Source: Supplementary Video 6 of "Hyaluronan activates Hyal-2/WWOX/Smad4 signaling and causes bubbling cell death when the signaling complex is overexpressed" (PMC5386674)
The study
The authors treat cultured cells with hyaluronan (HA), a large extracellular sugar polymer, and test how Hyal-2, WWOX and Smad proteins respond, partly by time-lapse three-protein FRET microscopy.

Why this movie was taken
It puts the FRET signal over the bright-field view of the same cells. DU145 human prostate cancer cells were transiently transfected with ECFP-Smad4, EGFP-Hyal-2(-sp) (a cytosolic form without the GPI anchor) and DsRed-monomer-WWOX, cultured overnight, then given HA (25 μg/ml). Grey is bright field; red is presumably FRETc, the calculated energy-transfer signal along the three proteins. Floating material can give false signal. Single panel, 97 frames. The text says one picture per 20 min; the hard-to-read printed clock seems to run from about 0 to 1440, probably minutes (about 15 min per frame). Scale bar 50 μm.

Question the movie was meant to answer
Does FRET signal change in these cells after HA, when and where, and how do the cells look and behave over the same time?

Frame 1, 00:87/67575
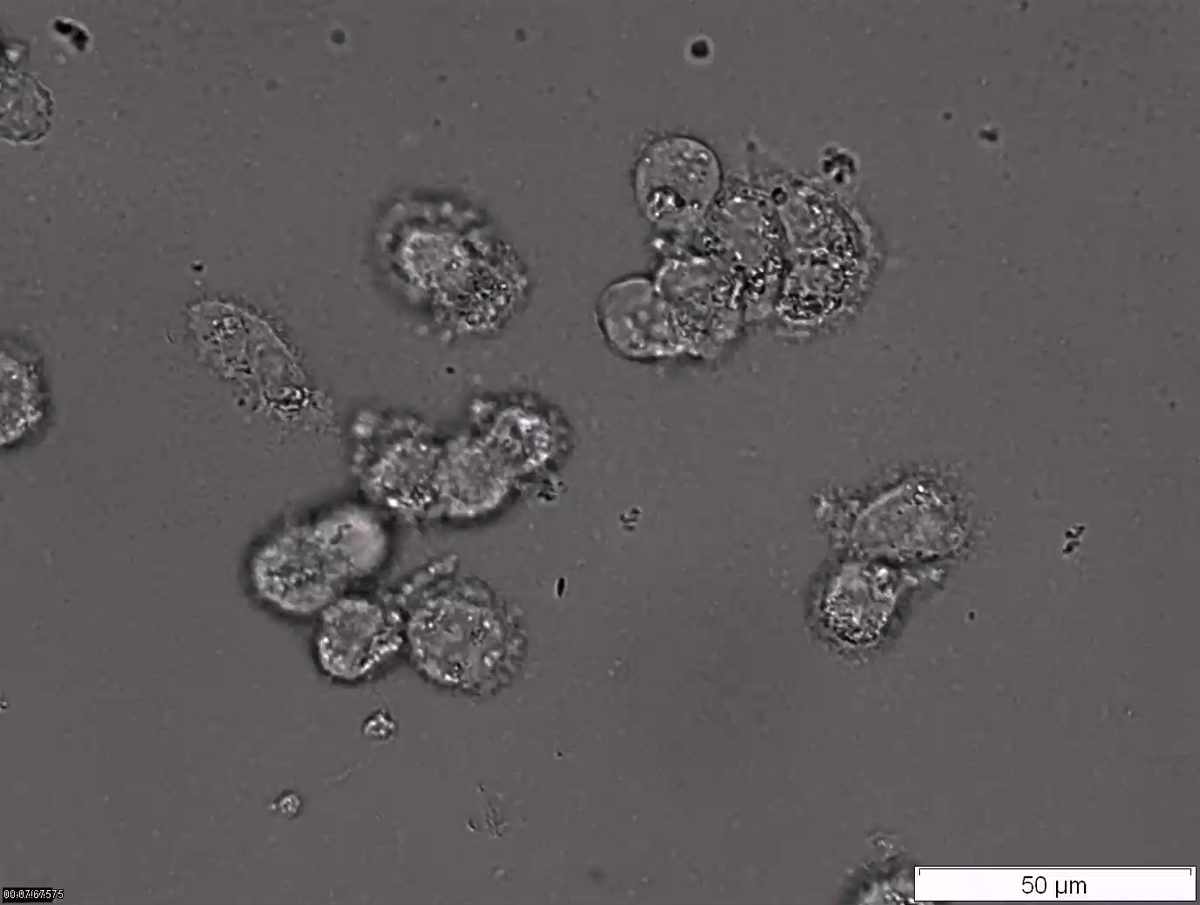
These DU145 prostate cancer cells carry a three-part relay inside them: ECFP-Smad4, EGFP-Hyal-2 and DsRed-WWOX. Hyal-2 is normally tethered to the cell surface by a GPI anchor, where it can bind and cut hyaluronan. Smad4 is the shared partner that carries Smad signals into the nucleus, and WWOX is an adaptor whose WW domains bind other proteins. Excited ECFP can pass energy to EGFP and on to DsRed only if the proteins lie within about 10 nm, so FRETc would report a Smad4–Hyal-2–WWOX assembly. Because this Hyal-2 is cytosolic, added hyaluronan probably acts through receptors or endogenous Hyal-2 rather than by binding the tagged form directly.

This first merged image shows no FRETc on any cell, but it is probably not a true zero. The companion FRETc-only movie of the same field already shows faint signal over the upper cluster, the doublet and the right-hand pair at 0 min. Some complex, or some background energy transfer, is therefore probably present at the start, and the overlay is missing here. The population already looks stressed or poorly spread: most cells are rounded, granular and clumped, with knobbly or ragged margins, and only one lone cell is clearly elongated and flattened. Two smooth, clear domes at the edge of the upper cluster may be swollen cells or large blebs. Transfection could explain this condition, so later rounding or death cannot automatically be credited to hyaluronan.

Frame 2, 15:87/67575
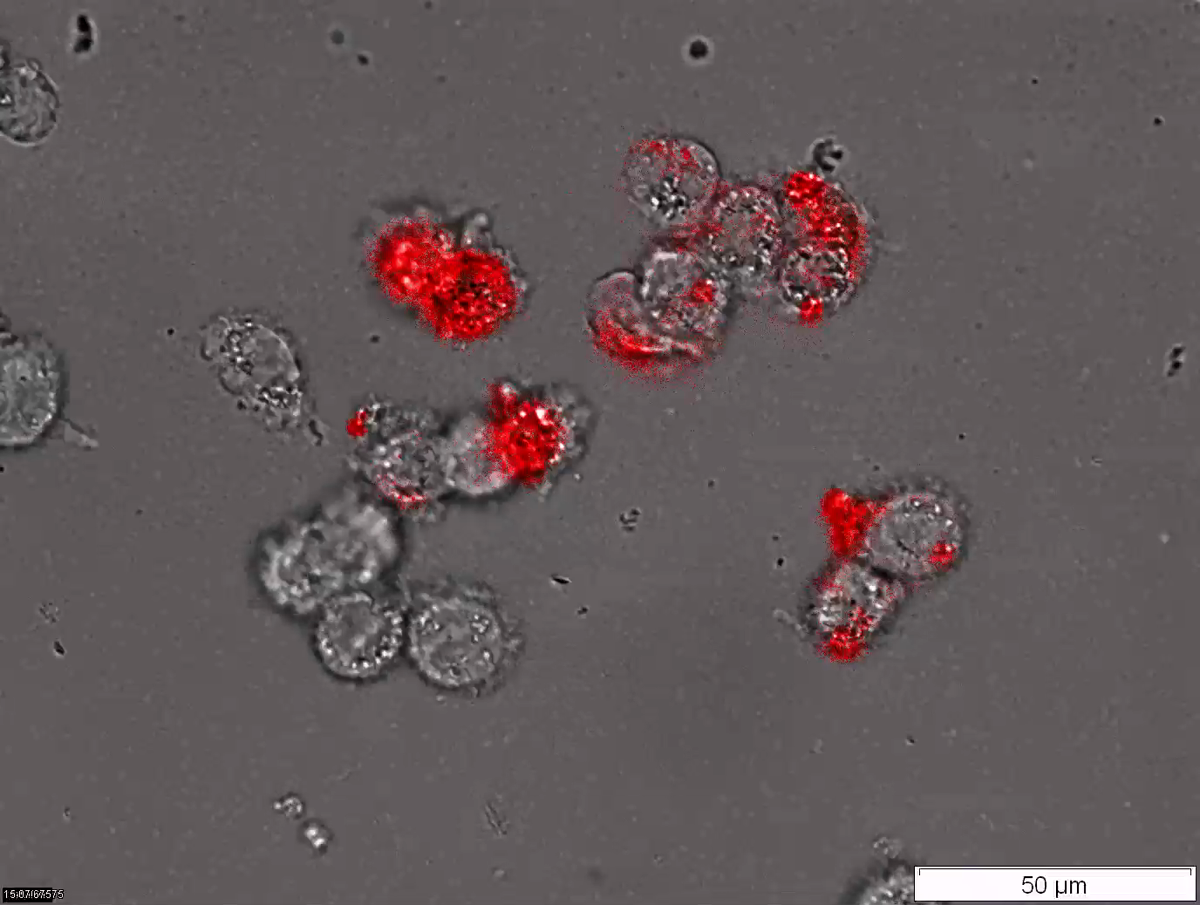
Several cells show Smad4–Hyal-2–WWOX FRETc within about 15 minutes of hyaluronan: it fills the ragged cell doublet and one end of the neighbouring chain. The all-at-once appearance is probably not an onset, because the companion FRETc-only movie has faint signal in these cells at 0 min, so the first merged image most likely lacked the overlay. The complexes, or background energy transfer from high expression, may have existed before hyaluronan or formed within minutes of it. New protein synthesis is unlikely at this speed, so pre-made proteins would have to associate.

The signal is patchy. The lone cell and the lower group stay dark, probably because they lack one of the three proteins. In the right-hand pair, signal concentrates in knobs and edge patches, where blebs or dying material could give false FRET. No consistent nuclear pattern shows.

Shapes change too: the lower clear dome has become a crescent with FRETc along its outer side, supporting a mobile bleb or lobe, while the dark lone cell shortens, so its retraction does not require detectable FRETc.

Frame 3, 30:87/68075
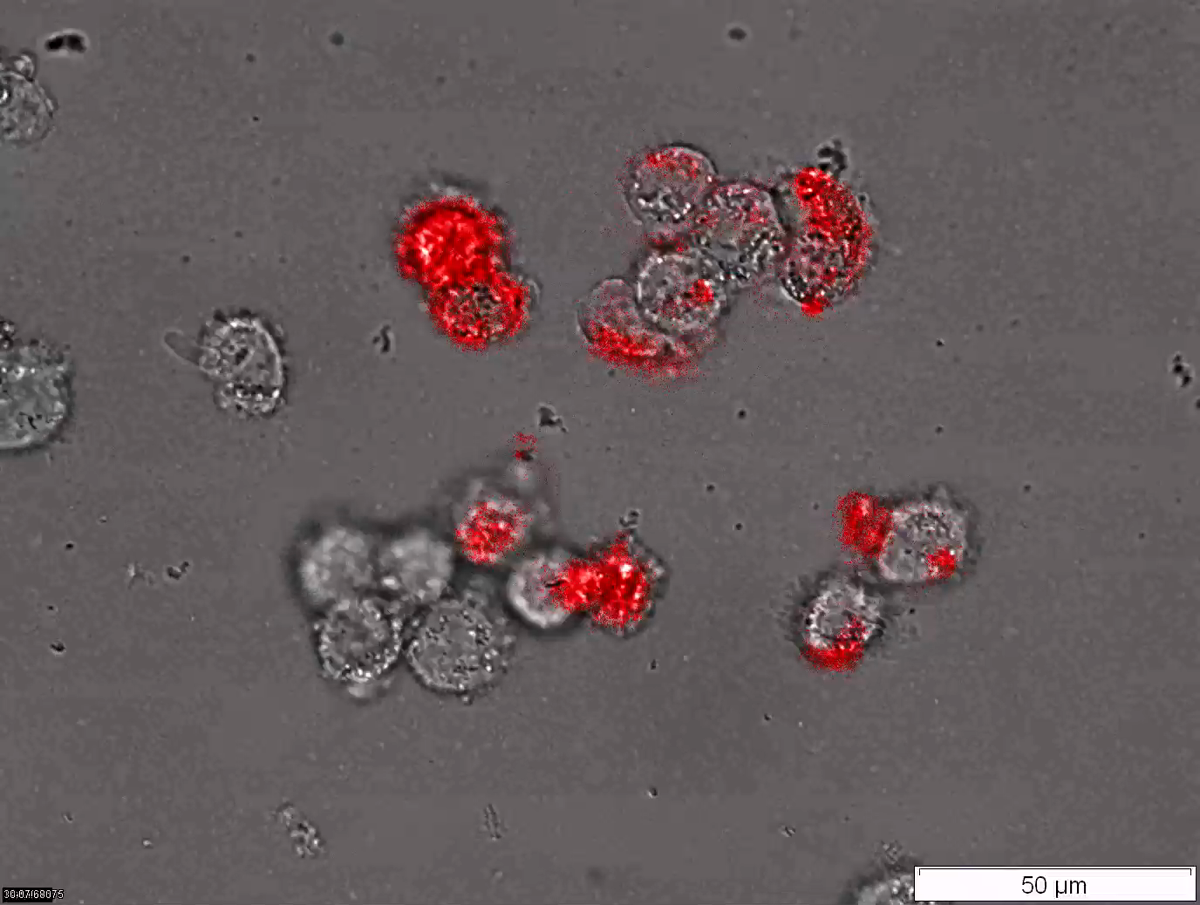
The Smad4–Hyal-2–WWOX signal has mostly held rather than spread: the doublet, the crescent lobe and the knobs on the right-hand pair keep their FRETc, while the lower group and lone cell stay dark. A jump followed by a near-plateau could mean rapid assembly, but it equally fits a first image that lacked the overlay. In the doublet, FRETc now leaves the granular middle of the lower cell weaker than its rim, perhaps because the cells have turned.

The cells are loosely anchored. The short chain has swung about 25 µm toward the dark group and reorganised, too far in 15 minutes for typical crawling by such round cells, so drift or rolling is likely. One chain cell, probably the one with only edge patches before, now shows FRETc across its body, though rotation or focus could explain this. The blurred body beside it resolves into two rounded cells, either a division or overlapping cells separating.

The dark lone cell has lost its tail and bears a thin projection on the opposite side, so its surface remains active without detectable FRETc.

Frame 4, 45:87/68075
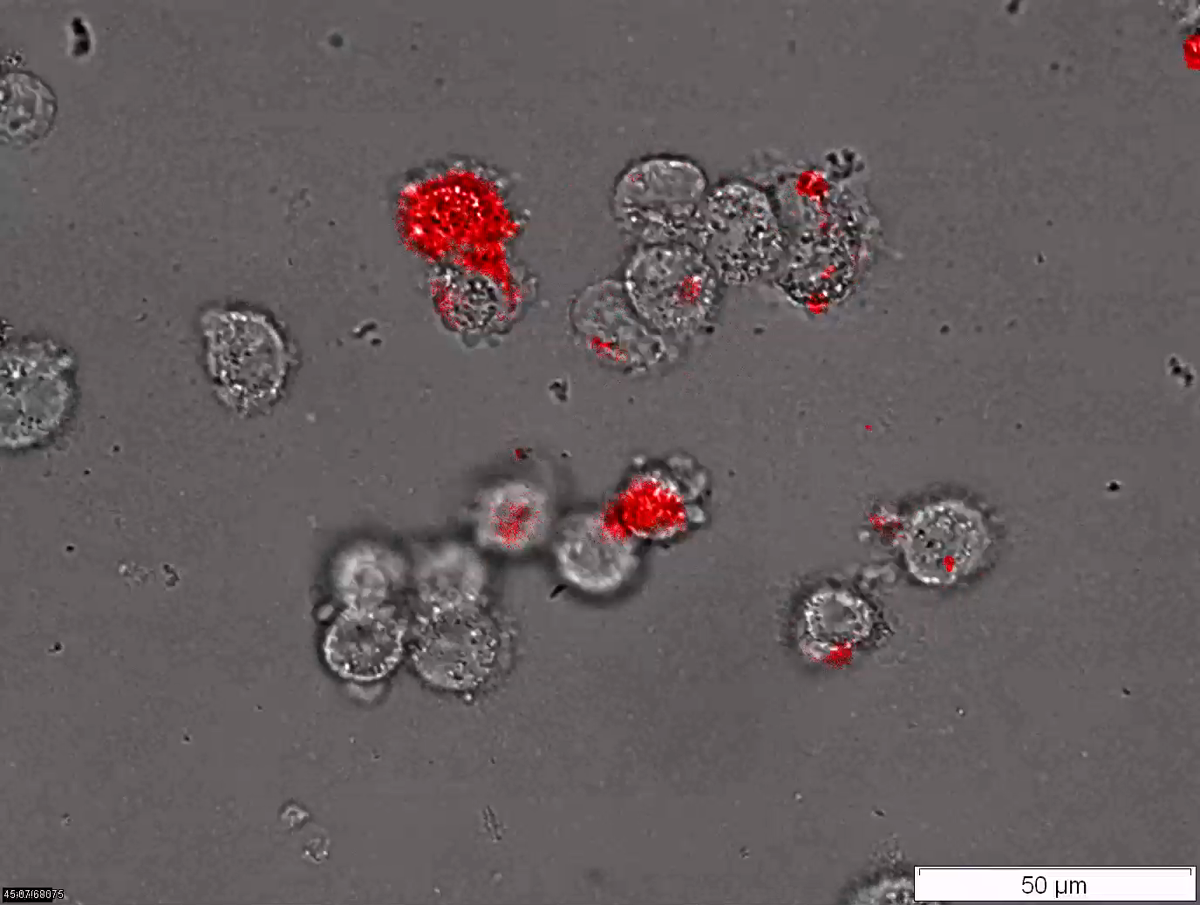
The Smad4–Hyal-2–WWOX signal is now receding in most cells, so the plateau I described was brief. The crescent lobe loses nearly all its FRETc, the cell at the far end of that cluster keeps only a few patches, and the right-hand pair's knobs shrink. The upper doublet cell stays strong throughout, while its partner keeps signal mainly at the rim and where the two meet. The complexes may be coming apart or being degraded, lasting longest where expression is high. But faint, diffuse signal vanishing from many cells at once also fits a focus or threshold change.

In the chain, the bright cell now bears several rounded blebs with almost no FRETc, as does the lower doublet cell. Blebs form where pressure lifts membrane off the actin cortex; here the complex seems to remain in the cell body, or the blebs are too thin to register. The chain has swung partly back, supporting loose attachment, and the dark lone cell has withdrawn its projection.

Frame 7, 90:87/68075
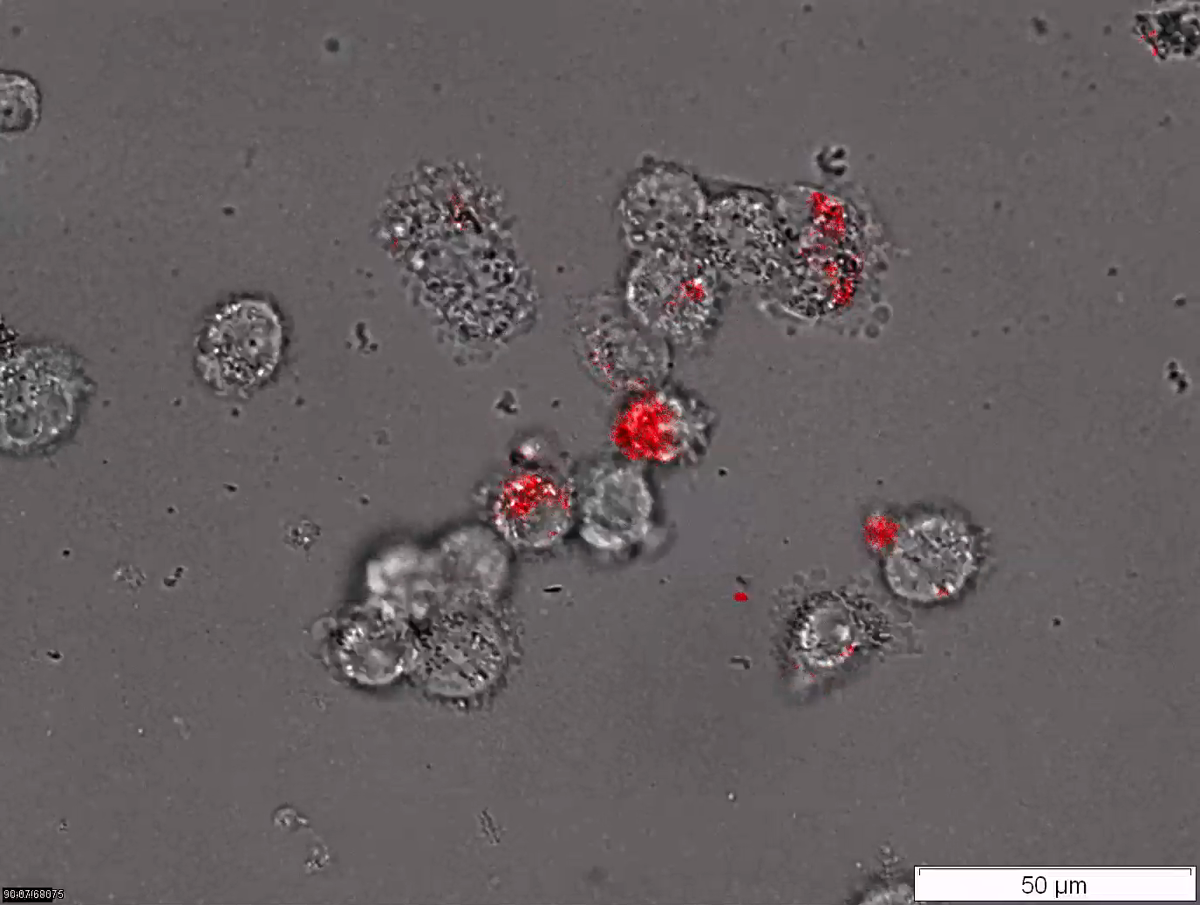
The brightest doublet loses its Smad4–Hyal-2–WWOX signal abruptly. It kept strong FRETc to about 60 minutes, then shows almost none at 75 and 90 as both cells look flat, coarsely granular and ragged. Soluble tagged proteins may have leaked through a ruptured membrane, or the complex may have dispersed inside intact cells; nothing here reports membrane integrity. FRETc also fell in most other cells at 75 minutes, so a focus or threshold change contributes, but other cells had partly returned by 90 and the doublet had not. The crescent lobe similarly becomes a thin, ragged remnant with little signal. High expression may have made the doublet vulnerable, but this is unproven.

Elsewhere FRETc rebounded at 60 minutes, dipped at 75 and partly returned, so the general recession I described at 45 was mostly fluctuation, probably focus or threshold. The bright chain cell keeps signal on one side of its body while its blebbing side stays nearly dark, and its chain has swung to meet the upper cluster, by drift or adhesion. The dark lone cell remains rounded but intact. A speck of signal in cell-free medium confirms that floating material can mimic FRET.

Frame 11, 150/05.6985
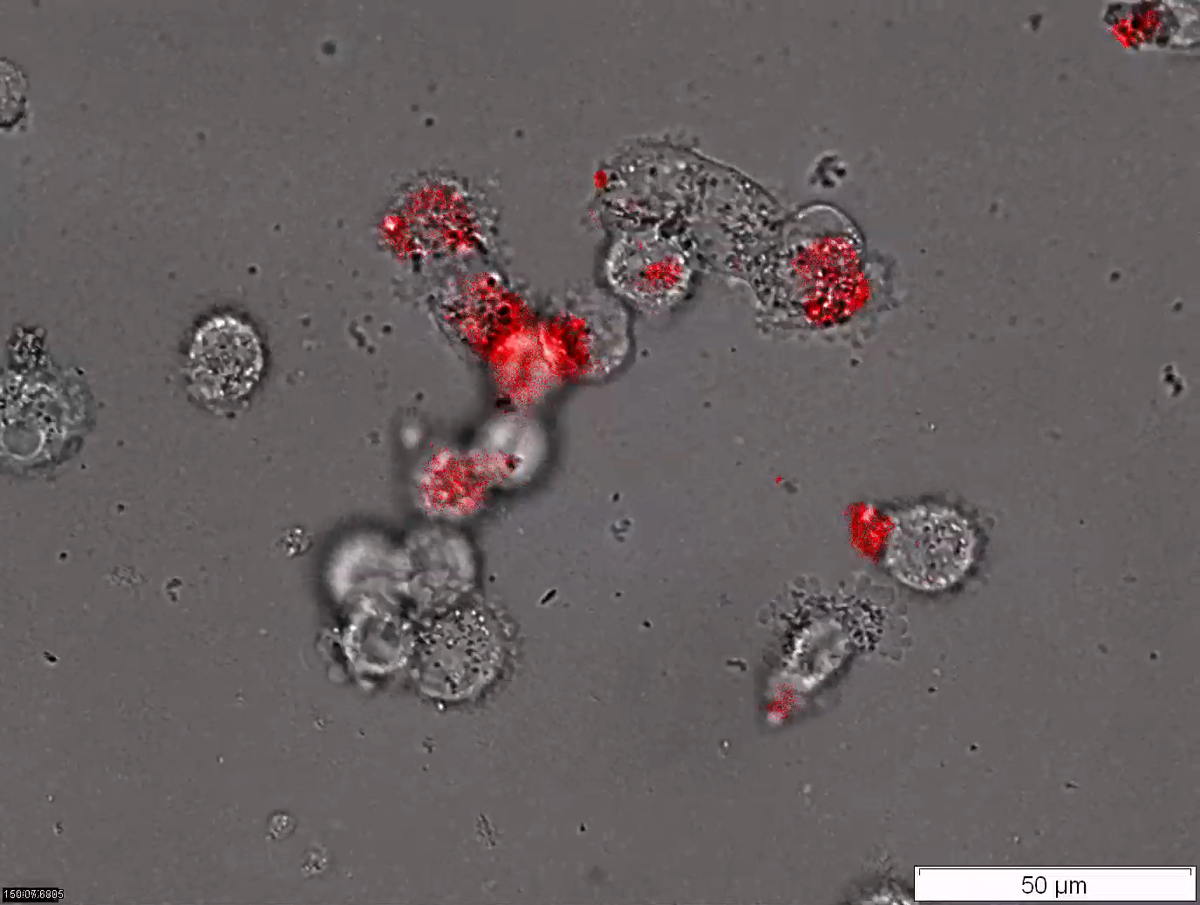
The ragged doublet regains Smad4–Hyal-2–WWOX FRETc, first in patches of the upper cell, then along its partner's margin, and strongly in both by 150 minutes. This argues against rupture, because leaked proteins would not readily return. The complex may be reassembling in stressed but intact cells, though both remain coarsely granular, and dying material can produce false FRET. The last step is partly shared by other cells, so focus or threshold probably adds to it.

The crescent lobe's ragged remnant seems to recover too: by 120–150 minutes a smooth, round cell with FRETc on one side lies in its place, although the overlapping chain makes its identity uncertain. The chain's bright cell has moved up between it and the doublet, and the signals now overlap; this shows contact, not transfer of complexes.

In the upper cluster, neighbouring rounded cells flatten into an arched, smooth-edged body with almost no FRETc, through spreading or swelling, while the far-end cell regains a clear dome beside its concentrated signal. In the right-hand pair, one cell stretches into a taper with FRETc near its tip; the other keeps signal only in its knob. The dark lone cell stays round.

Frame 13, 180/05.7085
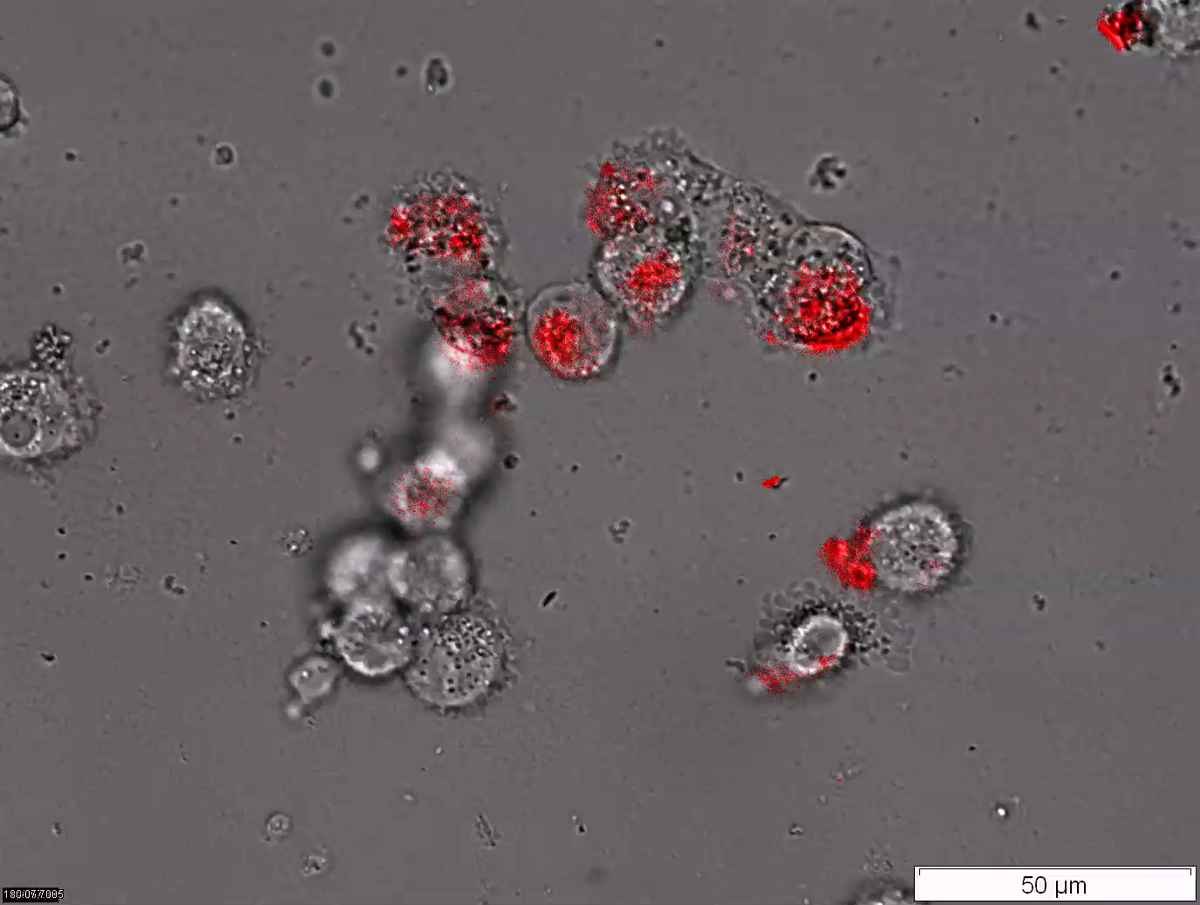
The Smad4–Hyal-2–WWOX signal is being redistributed among cells rather than rising everywhere. In the upper cluster, FRETc builds stepwise at the end of the arched body nearest the doublet and across the adjoining round cell, suggesting complexes are still forming there nearly three hours after hyaluronan. But a floating particle brightens too, so threshold or focus may contribute.

The round cell beside the doublet pulls clear with its own signal concentrated in its interior, so the earlier overlap was contact without lasting adhesion. That compact patch could be nuclear or perinuclear; without a nuclear marker I cannot tell. The blurred cell below the doublet loses almost all FRETc as its outline blurs further, so it probably rose out of focus rather than disassembling its complexes.

In the dark lower group, one cell pushes out a thin process that within 15 minutes gives way to a bulbous lobe, consistent with blebbing. It shows no FRETc, so this surface activity does not require detectable complex.

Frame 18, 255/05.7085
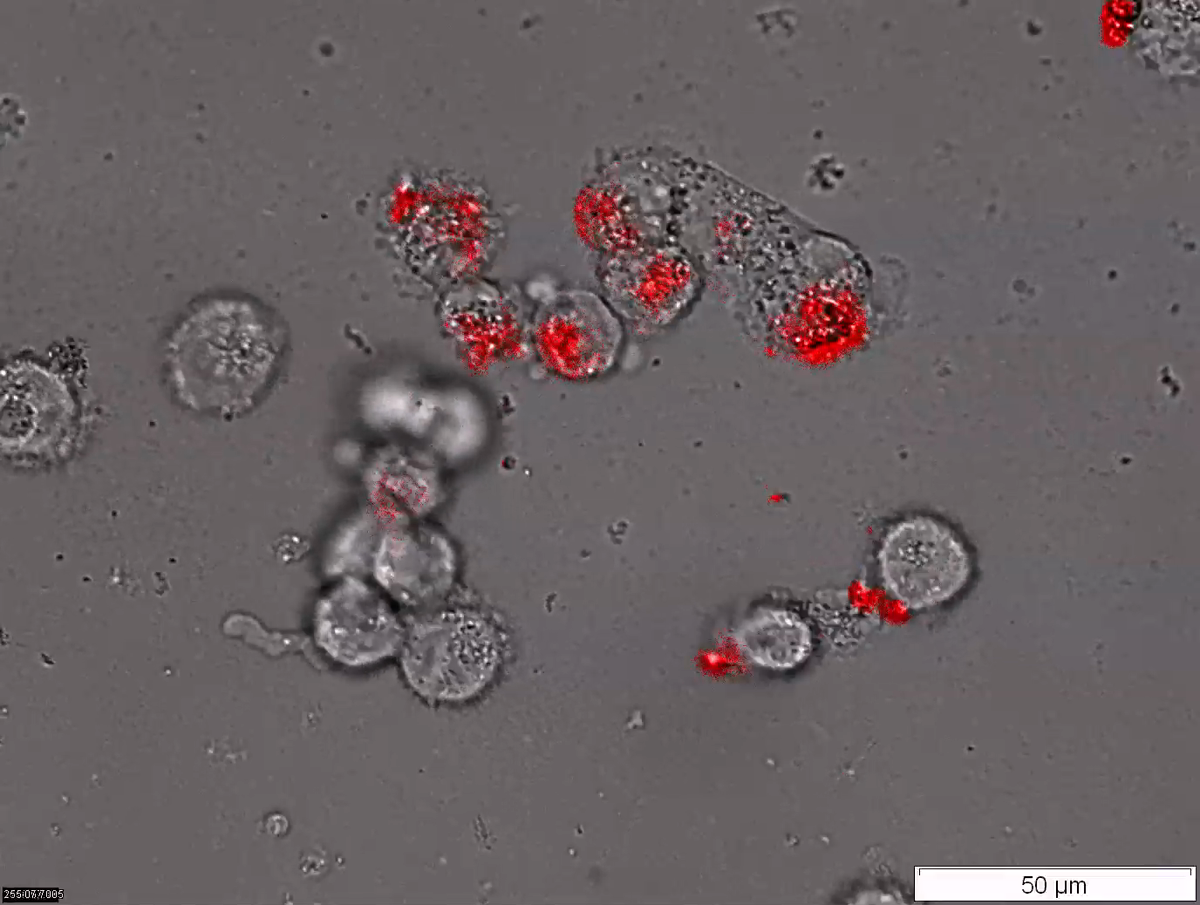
The Smad4–Hyal-2–WWOX signal has settled into stable, cell-specific stores rather than spreading. The round cell beside the doublet and its neighbour keep compact, off-centre FRETc in their interiors throughout, while small blebs on the round cell stay dark. Persistent assembly or a protein-rich, possibly aggregated compartment could explain this. The chain's faintly positive cell loses signal as it blurs, then regains it as it sharpens, strengthening the focus explanation. Its blurred neighbours separate from the doublet, so that contact was weak too.

The dark lone cell enlarges steadily from about 15 to over 20 µm across and becomes rounder and smoother. It is probably flattening onto the substrate or swelling; either way, this requires no detectable complex. A dark lower-group cell extends a thin process with a bulbous tip, roughly 15 µm long, mostly within the last 15 minutes.

In the right-hand pair, the lower cell approaches its neighbour, then stretches away with FRETc at its outer tip. The upper cell's body stays nearly dark beside its bright knob, which may be attached debris.

